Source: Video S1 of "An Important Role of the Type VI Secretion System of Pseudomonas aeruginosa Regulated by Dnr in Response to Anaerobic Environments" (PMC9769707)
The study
The authors ask whether Dnr, a transcriptional regulator of nitrate respiration, has any effect on the bacterium's three type VI secretion systems (H1, H2, H3) when cells grow with or without oxygen. They compare wild type (PAO1), a dnr deletion mutant (Δdnr) and the mutant carrying dnr on a plasmid (Δdnr/p-dnr).

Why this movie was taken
It accompanies the microscopy of the H2 system. Cells carry ClpV2 fused to sfGFP (green); ClpV2 is the H2 protein that takes apart the contracted sheath of the injection apparatus so its parts can be reused. Cells were grown in LB with 15 mM KNO3 at 37°C to OD600 1.0, aerobically or anaerobically, then placed on agarose pads at room temperature and imaged at once (100× phase objective). Green is shown over a grey image with dark cells. The printed label gives condition and strain and changes during the file: the first frame reads Aerobic(PAO1/EV), the last Anaerobic(Δdnr/p-dnr). EV is probably the empty vector. Clips seem to follow one another; their full order, frame interval and scale are not given.

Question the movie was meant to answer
How does the ClpV2-sfGFP signal in the cells compare between strains and between the two oxygen conditions?

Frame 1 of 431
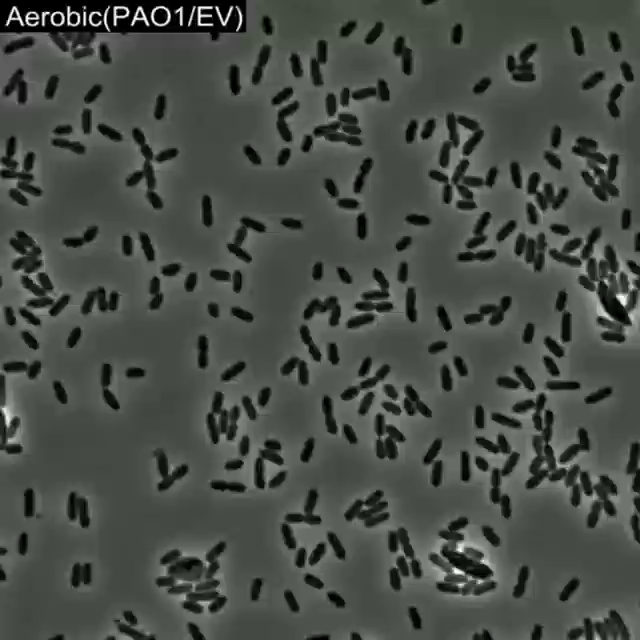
Each Pseudomonas aeruginosa rod can build H2-type secretion machines: an envelope-anchored baseplate on which a contractile sheath assembles around an inner tube. In type VI systems generally, the sheath contracts, driving the tube and its toxins outward, and a ClpV ATPase then dismantles the spent sheath for reuse. ClpV2-sfGFP should therefore appear as a diffuse cytoplasmic signal when the protein is present but idle, and as transient spots where it gathers on contracted sheaths. Spots report recent firing, while overall brightness reports ClpV2 abundance.

The experiment asks whether Dnr changes this activity. From other work, Dnr responds to nitric oxide and acts below the oxygen sensor Anr to switch on denitrification genes, so its influence should be greatest without oxygen, when nitrate replaces it as the electron acceptor.

Here the aerobic wild type provides the baseline. The population looks intact and recently growing, with many single rods and some end-to-end pairs that are probably recently divided sisters. Neither isolated nor clustered cells show clear ClpV2 foci or a distinct cytoplasmic glow, so H2 appears quiet or weakly expressed. One frame could miss brief firing, and a dim signal could fall below the display range, so this does not show that ClpV2 is absent.

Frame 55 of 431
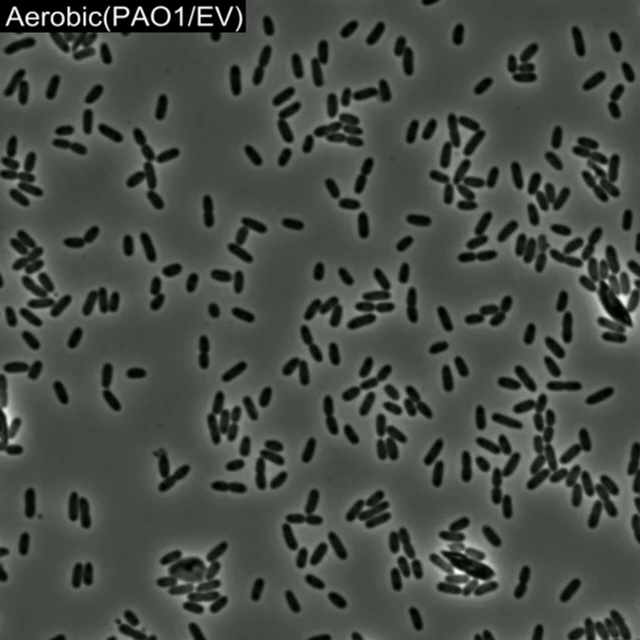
The aerobic wild type stays quiet: no rod, isolated or pressed against neighbours, gathers ClpV2-sfGFP into a clear focus, and no cytoplasm visibly brightens. This extends the baseline from one moment to a series, making it less likely that the first view simply fell between firings. The sampled moments could still miss short-lived foci, and a weak diffuse pool could remain undetected, so low ClpV2 expression and idle ClpV2 cannot yet be told apart.

Touching sisters also show no response, so kin contact does not visibly provoke H2 firing here.

Nearly all cells keep their positions, and their lengths do not change measurably. The one abrupt event is mechanical: a small pale rod wedged against a dense, poorly resolved body slips sideways by most of its own length in a single step, with no ClpV2 response at its new contacts. It probably relaxed into a gap under the agarose, although a brief motile jerk would look the same. Midcell constrictions support the earlier reading that many pairs are dividing or newly divided. The lack of growth probably reflects a short recording, a slow recovery on the pad at room temperature, or both.

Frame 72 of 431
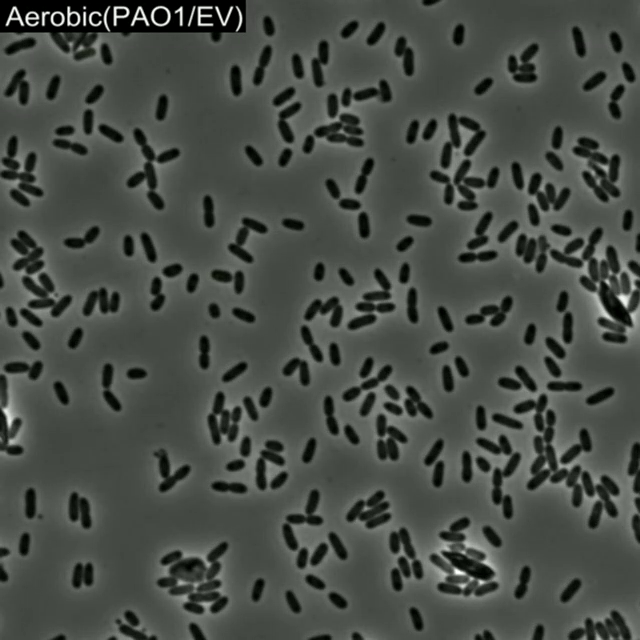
The aerobic wild type has not visibly changed: across a few hundred rods, ClpV2-sfGFP neither gathers into a clear focus nor brightens the cytoplasm, and no cell moves appreciably, lengthens or finishes dividing. Even cells packed around the dense, poorly resolved bodies show no localized response, so crowding does not visibly trigger H2 firing here.

The lack of signal across so many cells points to a population-wide state more than to a few cells caught between shots. The simplest guess is low H2 expression under these growth conditions, leaving too little ClpV2 to see. In other work, H2 genes respond to quorum sensing and growth phase, so oxygen need not be the only control. Machines that are assembled but not firing remain possible, because an extended sheath would not be expected to recruit ClpV2. This clip alone cannot reveal what Dnr does; that needs the mutant and the anaerobic cells.

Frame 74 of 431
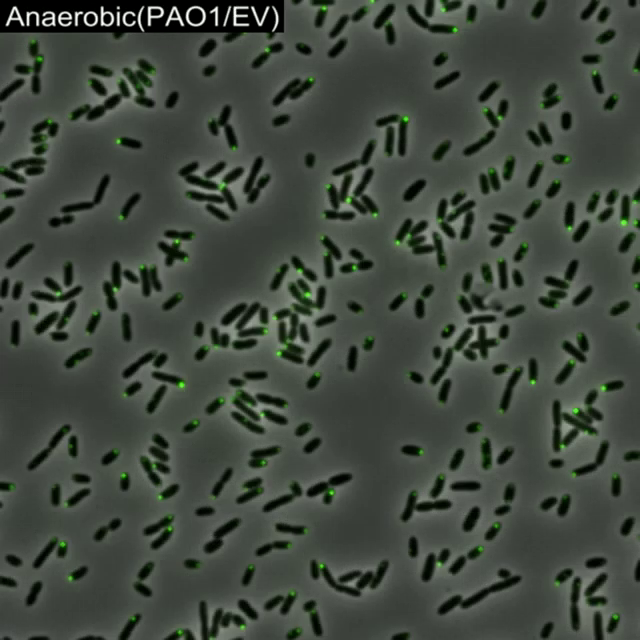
Wild-type cells grown without oxygen on nitrate have H2 machinery that looks switched on. This is a separate population, so the contrast reflects growth history, not cells responding between frames. ClpV2-sfGFP now forms foci in many rods, often one at or near a pole, while a few cells carry several and others have none. The aerobic silence was therefore not a dead reporter; low H2 expression with oxygen becomes the likelier explanation, if display settings match.

Foci occur in isolated rods as well as in clusters, so neighbour contact is not required. If they mark contracted sheaths, these cells fired recently, but one frame cannot separate this from stable polar clusters or protein displaced by the nucleoid. sfGFP needs oxygen to mature, so anaerobic levels may even be underestimated.

Some rods are longer or chained, perhaps from slower division during nitrate respiration. Dnr's role still needs the mutant.

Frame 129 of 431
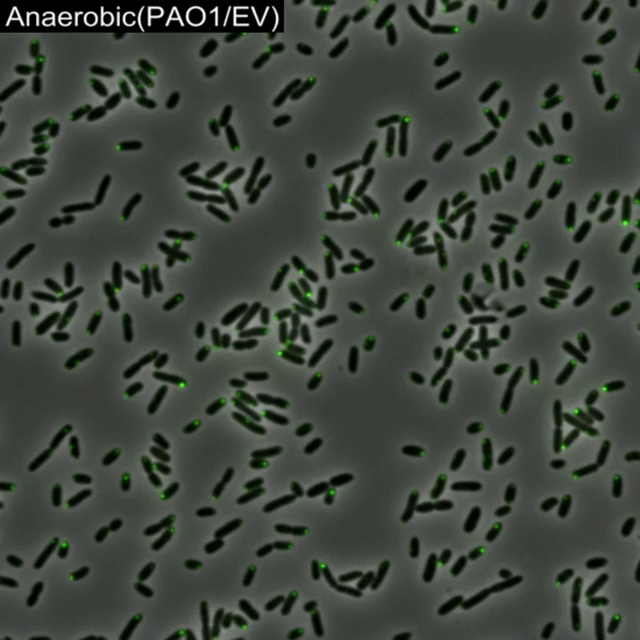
The anaerobic wild type holds its ClpV2-sfGFP in place: the same rods keep the same foci, mostly at or near a pole, and none of well over a hundred clearly appears, vanishes or moves to another site in its cell. One isolated rod swings slowly and carries its bright pole with it, which shows that the focus is fixed to the cell. Firing followed by disassembly should make ClpV gather and then disperse, in other type VI systems within seconds to a few minutes, so such stable foci are not what rapid firing cycles would produce. They could be sheaths that are slow to be dismantled, aggregated fusion protein, or ClpV held at the pole by something else; in Burkholderia thailandensis one ClpV still forms polar foci when its whole type VI cluster is deleted (PMC6394029). The earlier reading that H2 is switched on is therefore better supported for ClpV2 abundance than for firing.

Foci hold their brightness at first and then dim, by about 12% in the typical focus; some do not dim, but most change in the same direction, which fits photobleaching better than coordinated ClpV2 release.

The rods lengthen slightly, by roughly 2–3%, without dividing. They are alive and growing, and if they grow at ordinary rates the clip probably lasts minutes, long enough for at least some rapid firing to show.

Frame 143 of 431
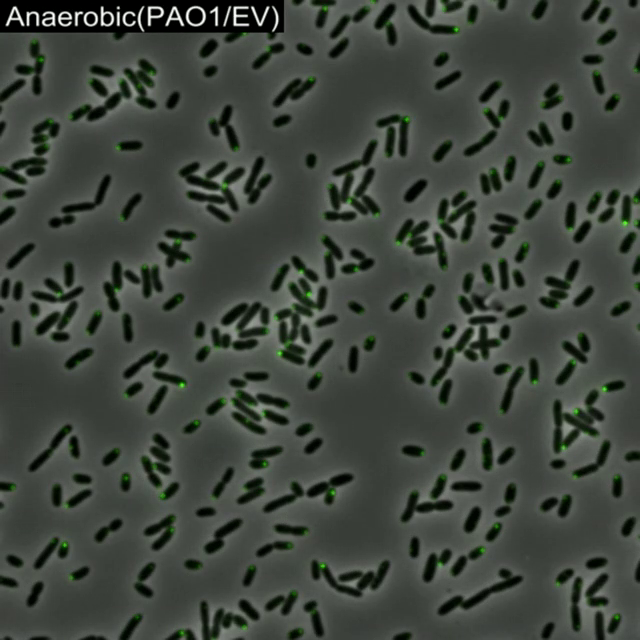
The anaerobic wild type changes only in brightness: its ClpV2-sfGFP foci lose roughly another tenth, while each rod keeps them at the same poles or flanks, and rods without foci gain none that I can follow. Bright and dark cells stay distinct even when they touch, so the unevenness is a lasting difference between cells, probably in how much ClpV2 each has made or clustered. If all cells were cycling through firing at different moments, some should have switched state, unless the clip is too short. This again supports ClpV2 abundance more than active firing.

The cells also show no rise in fluorescence on the pad in this stretch. If air reaches them there, newly maturing sfGFP should brighten them, so most of the fusion had probably matured already, or bleaching outweighs the gain. Nor do the cells visibly switch H2 off, but existing ClpV2 could outlast a drop in its synthesis.

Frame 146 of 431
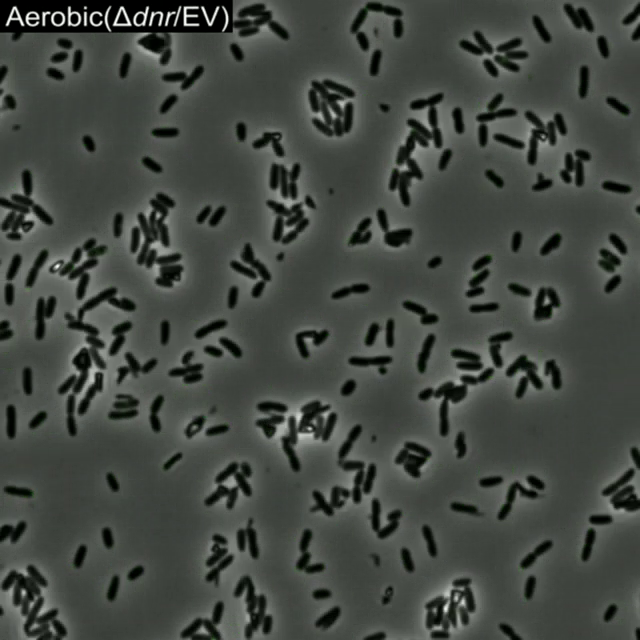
The Δdnr mutant grown with oxygen also keeps H2 quiet. This is a new population, so the loss of polar foci reflects a different strain and oxygen history, not ClpV2 dispersing in the cells just seen. No rod gathers ClpV2-sfGFP into a focus as strong as those of the anaerobic wild type. A minority carry a very faint, uneven signal, in one or two rods as a dim spot at a pole, which could be a little ClpV2 or just autofluorescence. Signals this weak are close to what the file can preserve, so their apparent absence in aerobic wild type is not a reliable strain difference.

Removing Dnr therefore does not release H2 with oxygen present, arguing against Dnr being the main brake there. That fits other work, in which Anr is inactivated by oxygen and nitric oxide is scarce, leaving Dnr little to do. The test is blind to activation, though, because the wild-type signal was already near zero. Only the anaerobic mutant can show whether Dnr raises or restrains ClpV2.

Some bodies have pale centres or distorted outlines, probably damaged or overlapping cells; one frame cannot tie this to losing Dnr.

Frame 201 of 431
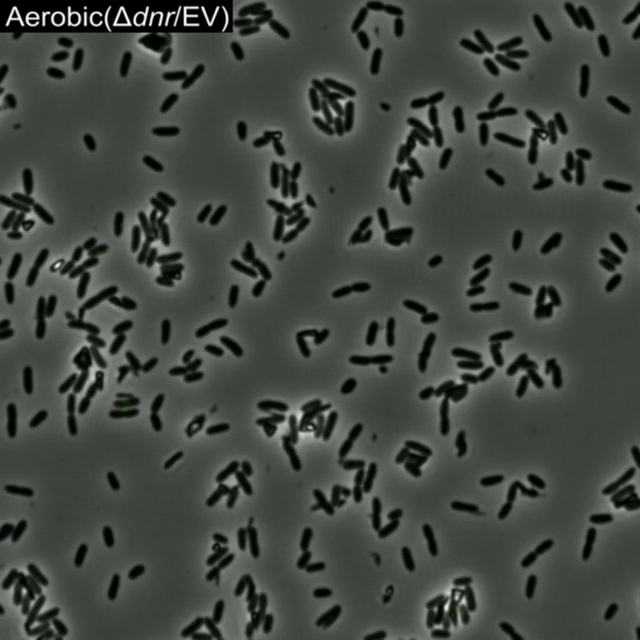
The aerobic Δdnr population stays quiet: no rod gains a clear ClpV2-sfGFP focus and no cytoplasm brightens, so the mutant's low signal is lasting rather than a gap between firings, unless events are very brief or too dim to see. The few faint spots, including those at poles, stay where they were; some hold their brightness and others fade without moving. They resemble dim versions of the stable anaerobic clusters more than a firing cycle.

The weak glow in a few clustered rods also fades, probably through bleaching, although signals this weak are easily altered by the file itself. Both ClpV2-sfGFP and natural fluorescence can bleach, so the fading does not say which is present. If it is ClpV2, a small minority of cells make a little even with oxygen, and one field cannot tie that to losing Dnr.

The rods neither grow nor divide measurably. One rod in a small touching group pivots on its neighbour late in the interval, with no ClpV2 response at the changed contact. The distorted bodies stay as they were, so no ongoing lysis is visible.

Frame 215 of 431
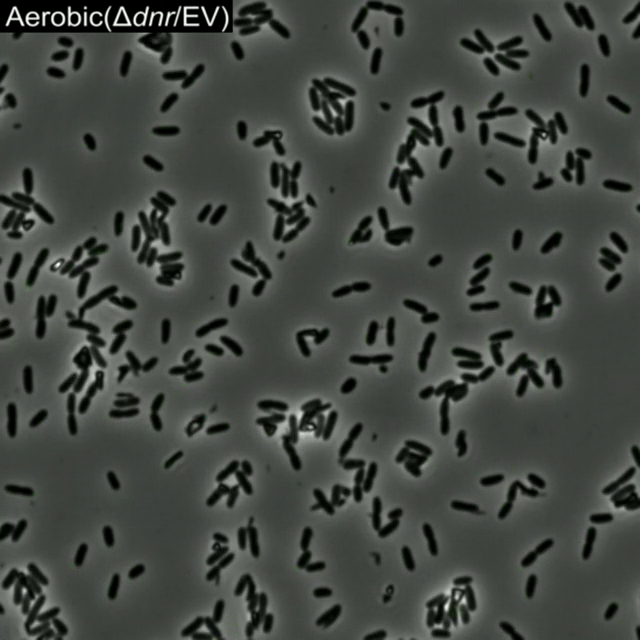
The aerobic Δdnr mutant shows one sudden change, and it is not in H2: a dense, angular body, probably several cells piled together, abruptly loses part of its darkness and keeps a paler centre afterwards. Its outline and the rod touching it do not move. The simplest reading is that a cell in the pile lost its contents through a breached envelope; a hidden rod slipping out of the overlap is possible, but should have changed the outline. No ClpV2-sfGFP gathers there, so nothing points to an H2 attack, and one event cannot be tied to losing Dnr.

Elsewhere no rod, single or clustered, gains a ClpV2-sfGFP focus or a brighter cytoplasm, and the faint spots stay at their poles. That persistence again fits small stable clusters, or possibly aggregated fusion protein, better than a sheath being fired and dismantled.

The tight clusters do not start to resemble the anaerobic wild type, even though respiring cells packed under agarose could in principle lower the oxygen around them. That says little about their ability to respond, because making new ClpV2-sfGFP and maturing its fluorophore would take minutes or longer. The cells mainly show the state they brought from the aerobic culture, so Dnr's role remains untested until its loss is seen in anaerobic cells.

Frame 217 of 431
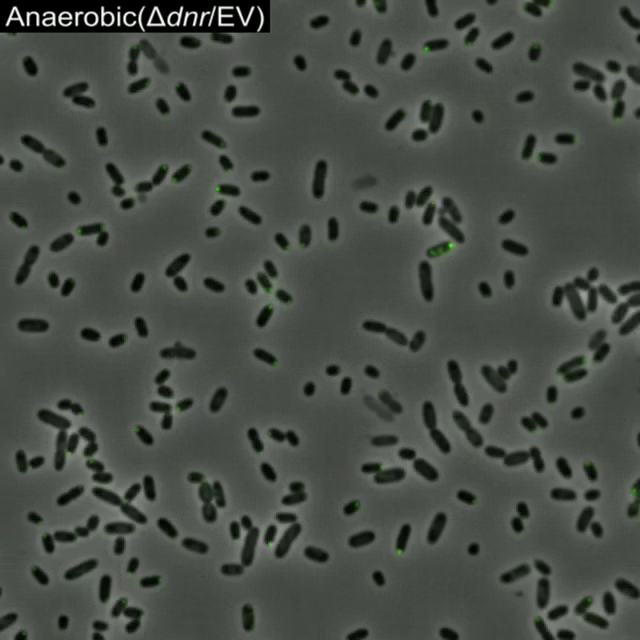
The Δdnr mutant grown without oxygen still makes and clusters ClpV2-sfGFP, so Dnr is not strictly required for the H2 signal seen after anaerobic growth. This is another separate population. A sizeable minority of rods carry foci, mostly single and near a pole, and one rod is conspicuously bright with several. Many others show none, and most foci are dim. That could mean Dnr normally boosts ClpV2, directly or through anaerobic metabolism, but judging the size of any loss needs cell-by-cell comparison with the anaerobic wild type at matched display settings. The remaining signal probably comes from Dnr-independent control, perhaps Anr or quorum sensing. One frame cannot tell firing from stable clusters.

Many cells are short and stubby, while others are broad and pale, and a few ghostlike bodies have probably lost their contents. Without Dnr, denitrification beyond nitrite is known to be impaired, so limited energy or nitrite stress could contribute to both poor cell condition and altered ClpV2 levels.

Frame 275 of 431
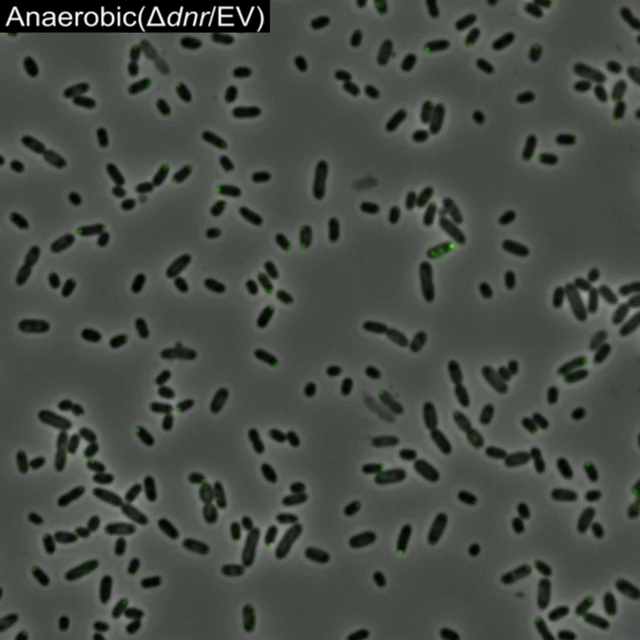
The anaerobic Δdnr mutant keeps its ClpV2-sfGFP where it was: rods with a polar focus hold it at the same pole, and I can follow no focus that clearly forms, disperses or moves. The brightest rod also keeps its several foci. Losing Dnr therefore changes neither the clusters' stability nor their usual position in any way I can see, so any effect of Dnr more likely lies in how much ClpV2 cells make than in how the clusters behave. As in wild type, such persistence argues against rapid firing cycles, unless the clip is very short.

The foci do not dim overall: the typical one ends about as bright as it began, and several weak ones become slightly easier to see early on. That early gain could be sfGFP maturing once air reaches the cells, but the image also sharpens after the start of the clip, so it is not evidence of new ClpV2. The scarcity of foci in the mutant is therefore not a product of fading.

The pale, ghostlike bodies were there from the start, and no rod visibly joins them. Even the intact neighbours touching the brightest rod stay dark and whole, so strong ClpV2 signal brings no visible killing of kin, as expected if they carry matching immunity proteins.

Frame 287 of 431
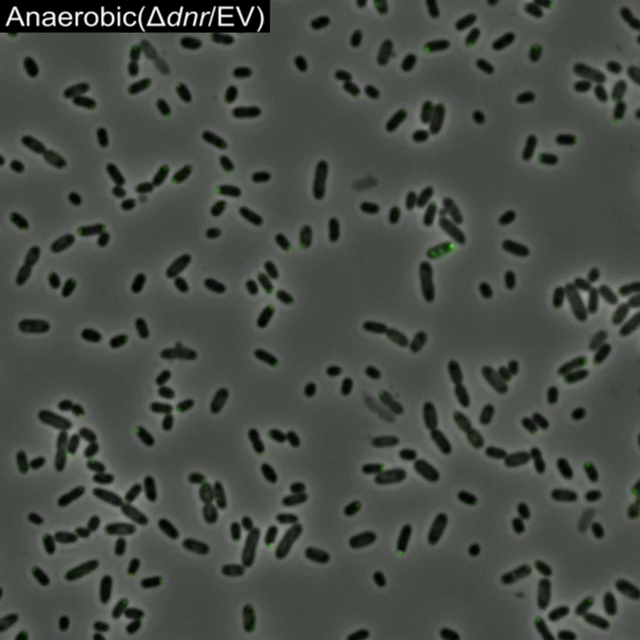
One anaerobic Δdnr rod abruptly loses its contents. A dark cell in a small group of short rods turns into a pale ghost early in the interval and stays that way, while its touching neighbour remains dark. The last note found no rod joining the ghosts; now one does, so at least some of them probably arose by the same process. A sudden drop in phase density means cytoplasm escaped through a breached envelope. The ghost keeps its rod outline, so the wall probably still holds the shape. That fits membrane failure better than the rounding and bursting known from explosive lysis in this species.

The cause is open: nitrite stress, poor energy supply, a phage-type lysis enzyme, or damage from the pad or light. The neighbour shows no clear ClpV2-sfGFP focus at the contact, so nothing points to an H2 attack, and one death cannot be tied to losing Dnr. Elsewhere, foci stay at their poles without clear turnover.

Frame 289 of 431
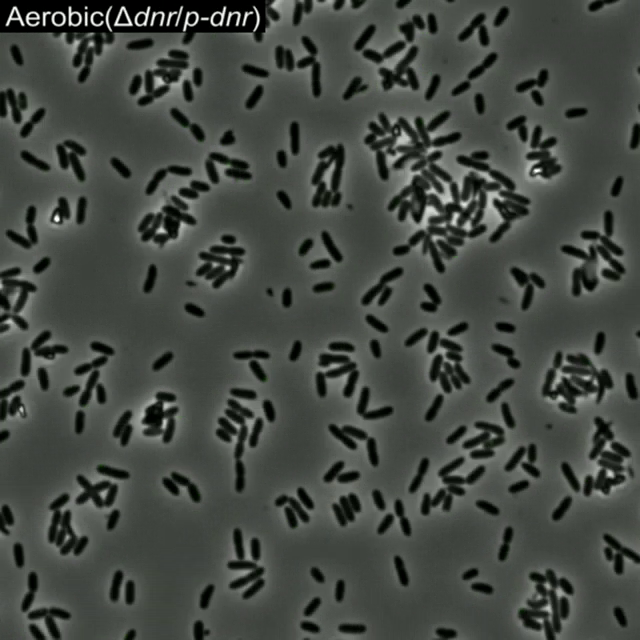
Putting dnr back on a plasmid does not visibly switch on H2 in cells grown with oxygen. This is a new population, so the lost polar foci reflect its strain and aerobic history, not ClpV2 dispersing. The rods show no clear ClpV2-sfGFP foci, only very faint traces along a few edges that may be background, much like aerobic wild type and Δdnr.

If the plasmid makes Dnr here, its presence is not sufficient to raise ClpV2. That need not mean Dnr cannot act on H2: in other work it needs nitric oxide to become active, and aerobic cells should make little. The informative comparison is the complemented strain without oxygen.

Most rods are evenly dark and intact, with far fewer pale ghosts than in anaerobic Δdnr, but oxygen alone could explain that. Many lie in side-by-side groups or dense clumps, perhaps through aggregation, yet crowding again brings no local ClpV2 response.

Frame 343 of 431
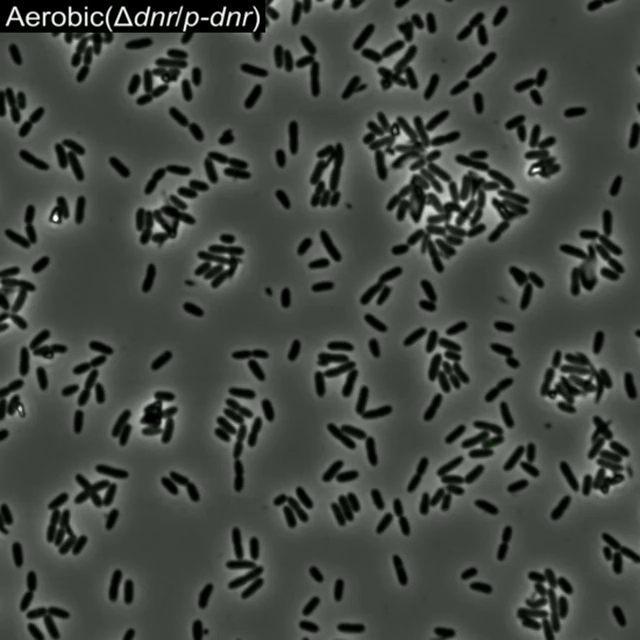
The complemented strain stays quiet with oxygen: no rod gains a clear ClpV2-sfGFP focus or a brighter cytoplasm, so the plasmid copy of dnr again does not visibly raise H2 under these conditions. The faint traces I called possible background keep their places at first and then nearly all vanish in one step, across the whole field at once. Neither bleaching nor firing would act so suddenly in unrelated cells; the image itself is redrawn at that moment, so the loss is a property of the file. The traces thus say nothing about sheath disassembly, and very weak ClpV2 could be present without showing.

The one clear event is mechanical. Late in the interval, rods piled in a small clump abruptly rearrange, and the dense dark body they formed opens into separate rods, while two neighbours swing parallel. Its darkness thus came from overlapping cells. A trapped rod probably slipped flat under the agarose or moved by its own motility; nothing shows which. The new contacts bring no visible ClpV2 response, and no rod clearly divides or lyses.

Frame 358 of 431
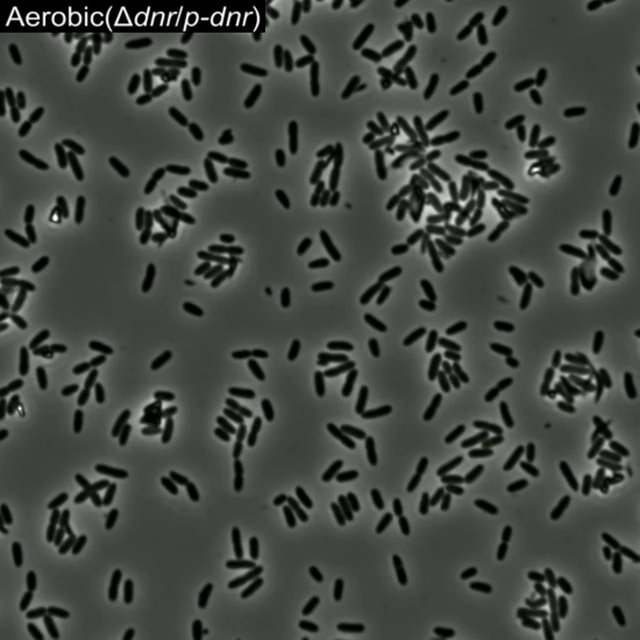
The aerobic complemented strain does not visibly change: no rod gathers ClpV2-sfGFP into a new focus or brightens its cytoplasm, and none clearly divides or lyses. At most, a barely detectable trace persists in one clustered rod, without the gathering and dispersal expected of a firing cycle.

With oxygen, wild type, Δdnr and the complemented mutant therefore all show the same low visible ClpV2. If the plasmid supplies Dnr, its level hardly matters here, probably because the protein stays inactive without nitric oxide or because another control holds H2 down. A small effect below the display range would be missed.

The rods now hold their places, including those in the clumps, with no further rearrangement. That makes the earlier shift look more like a single release of trapped cells under the agarose than sustained motility, although a brief motile move is still possible.

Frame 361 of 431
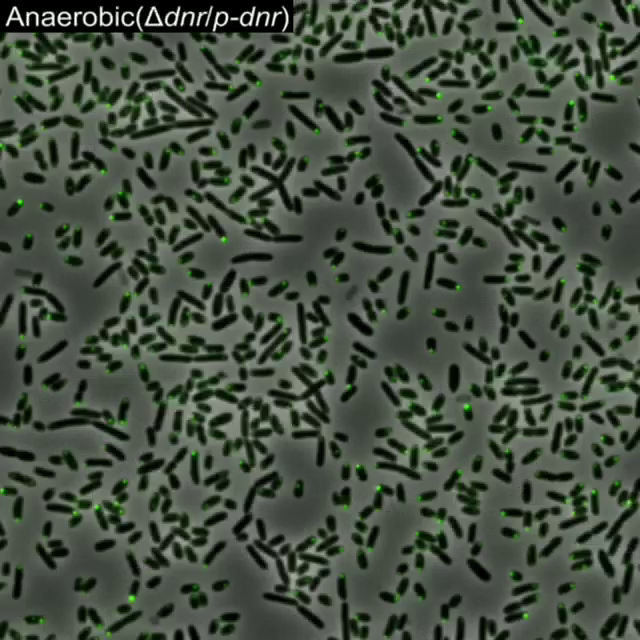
The complemented strain grown without oxygen makes and clusters ClpV2-sfGFP in many of its rods, so the plasmid copy of dnr accompanies strong H2 signal only when oxygen was absent. This is another separate population, not aerobic cells responding. Foci again sit mostly at or near a pole, in about a third of the well-separated rods. Short and long cells both carry them; the shortest, probably newly divided, cells have them least often, and some very long cells have none. Signal appears in more cells than in anaerobic Δdnr, closer to wild type, which is what restored Dnr would do if it raises ClpV2. The aerobic and anaerobic complemented cells together fit a regulator that needs low oxygen, and in other work nitric oxide, to work. The haze between cells is also higher, in a much more crowded field, so the gain should be judged from discrete foci.

Uneven plasmid dosage could add to the cell-to-cell differences. Pale ghosts are few, so restored denitrification may also ease nitrite stress, making an indirect effect on ClpV2 possible. Firing cannot be judged from one frame.

